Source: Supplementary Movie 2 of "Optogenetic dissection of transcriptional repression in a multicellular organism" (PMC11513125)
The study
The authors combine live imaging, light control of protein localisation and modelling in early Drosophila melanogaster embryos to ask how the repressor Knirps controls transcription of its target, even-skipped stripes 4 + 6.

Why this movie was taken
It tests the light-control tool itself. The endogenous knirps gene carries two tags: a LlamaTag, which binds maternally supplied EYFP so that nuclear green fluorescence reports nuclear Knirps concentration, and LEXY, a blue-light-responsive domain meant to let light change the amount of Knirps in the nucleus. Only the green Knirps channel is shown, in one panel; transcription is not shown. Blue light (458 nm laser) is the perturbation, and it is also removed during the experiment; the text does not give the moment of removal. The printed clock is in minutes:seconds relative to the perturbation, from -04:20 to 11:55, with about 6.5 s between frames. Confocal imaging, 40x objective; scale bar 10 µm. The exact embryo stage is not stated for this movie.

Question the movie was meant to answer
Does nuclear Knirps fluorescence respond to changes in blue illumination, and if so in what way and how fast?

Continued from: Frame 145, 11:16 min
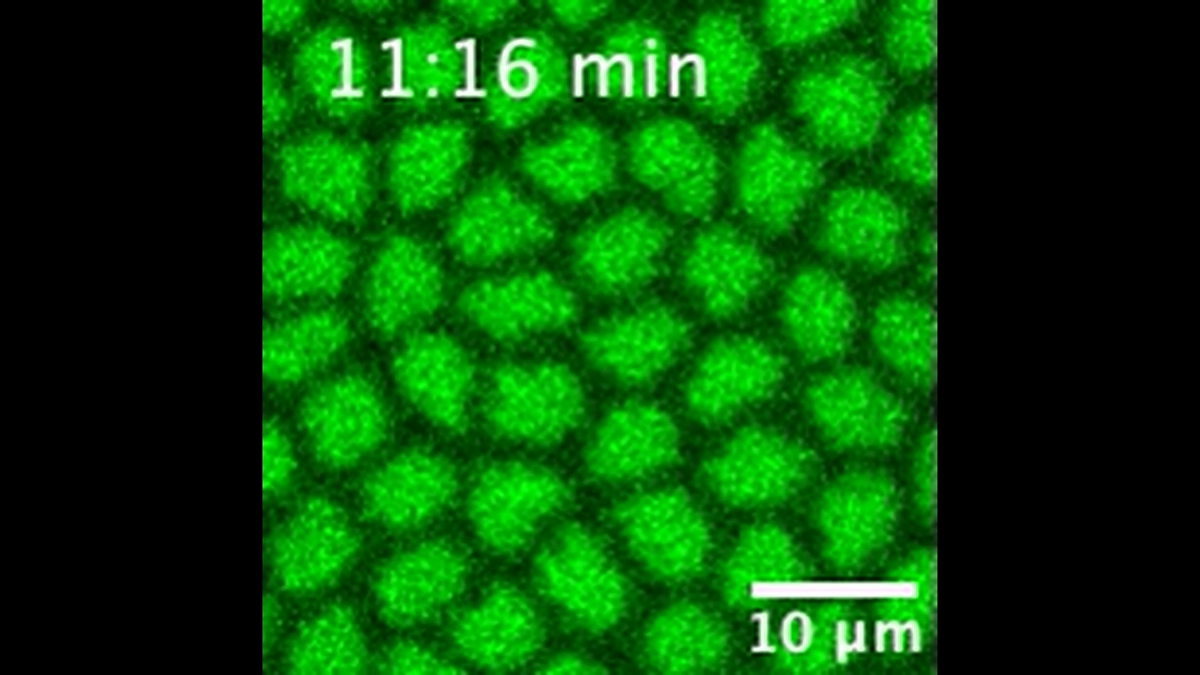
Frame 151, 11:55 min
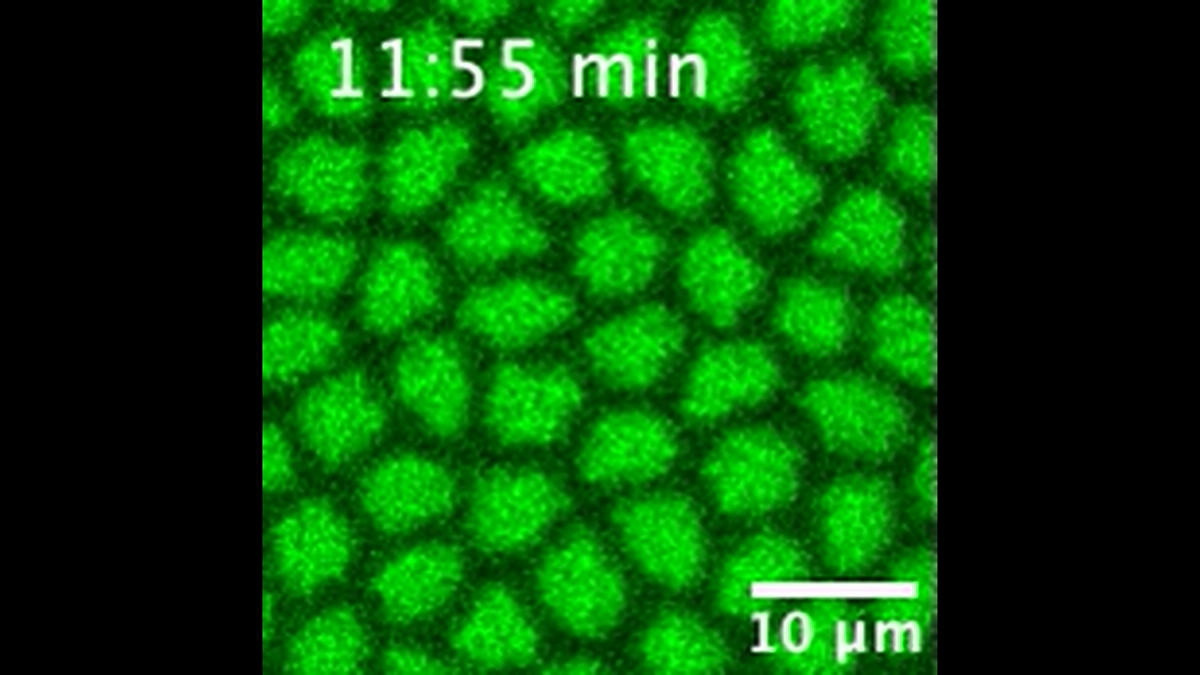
Knirps holds its plateau in the nuclei to the end of the movie, about seven minutes after blue light ended. Over these 39 seconds nuclear signal changes by less than 2% and the cytoplasm by about as little as frame-to-frame noise, so the slow loss of contrast pauses. Import and retention still balance export and turnover.

The lobed nucleus keeps its indentation until about 11:35, then fills out to a smooth oval by 11:55 without dividing. That suggests passing deformation by the cytoskeleton or a shifting optical section. Its neighbours also change outline while remaining in interphase.

Across the movie, light lowered nuclear Knirps within seconds and darkness restored it to its earlier level in a little over a minute, after which it climbed about a tenth higher. LEXY works here as a fast, reversible switch on Knirps location. Whether even-skipped repression follows as quickly cannot be judged, because transcription is not shown.

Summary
Knirps continually crosses the nuclear envelope in these interphase nuclei, so its nuclear level reflects the balance of import, retention and export. The LlamaTag makes that level visible by carrying maternal EYFP with it. In darkness, from -04:20 to -00:13, import and retention dominate and nuclear Knirps rises by about 13%, partly in abrupt steps that may be optical. Blue light probably unmasks LEXY's export signal for the CRM1 exportin. Nuclear signal drops by a tenth within about 6 s and most of the loss is over by 26 s, while the cytoplasm brightens, peaks at 13 s and then largely fades. The lower nuclear balance holds through 01:50 and 03:54. Light goes off between 04:33 and 04:39, and Knirps refills the nuclei, reaching its pre-light level by 05:57, as LEXY presumably closes again and the cytoplasm darkens. Nuclear signal then climbs more slowly, to a plateau about a tenth above the pre-light level from about 08:10 to 11:55, while the cytoplasm brightens too. No nucleus divides, and all respond together to light, so regulated transport explains the changes better than division, degradation or lasting bleaching.

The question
Yes. Blue light lowers nuclear Knirps fluorescence and its removal restores it. The movie answers direction and reversibility clearly: compare -00:13 with 01:50 and 03:54, then with 05:57. Speed is answered well for display brightness: half the loss takes about 10 s, and half the return to the pre-light level about 20 s, complete in about 80 s. Opposite changes in the cytoplasm support relocation, although the field as a whole loses about a fifth of its signal under light, so some exported Knirps probably leaves the imaged plane, and some EYFP dimming is possible. The response is partial: nuclei dim by about 30% and stay brighter than cytoplasm, and unbound EYFP prevents reading the remainder as Knirps alone. One light cycle in one field, with no LEXY-free control, leaves the CRM1 mechanism and embryo-to-embryo variation untested. Effects on transcription are not shown.

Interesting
1. Nuclei at the end are about a quarter brighter than at -04:20 and a tenth brighter than just before light, and after about 06:50 the cytoplasm brightens as well. The study's embryo without the light perturbation also gains nuclear Knirps, at about 3% per minute in mid cycle 14, and later gains cytoplasmic signal, so continued synthesis is the likely cause. The rise is clear; focus could contribute. Test with z-stacks and blocked translation.

2. Nuclei are round at -04:20 but smaller in cross-section, by about a fifth, and more oval or irregular by 09:12 and 11:55. Most of the shrinkage occurs between 01:50 and 05:57. This may reflect cytoskeletal forces or the nuclear elongation known from cycle 14. The embryo without the light perturbation also loses round nuclei late in cycle 14, so light is probably not needed, but one optical section cannot separate shape from focus. Test with an envelope marker in z-stacks, with and without light, and with microtubules disrupted.

3. Nuclei empty about twice as fast as they refill. LOV2 dark reversion may limit recovery, or import may simply be slower than export. The asymmetry is fairly certain, the cause is not. Test with faster- or slower-reverting LOV2 variants, and measure import by photobleaching nuclei in darkness.

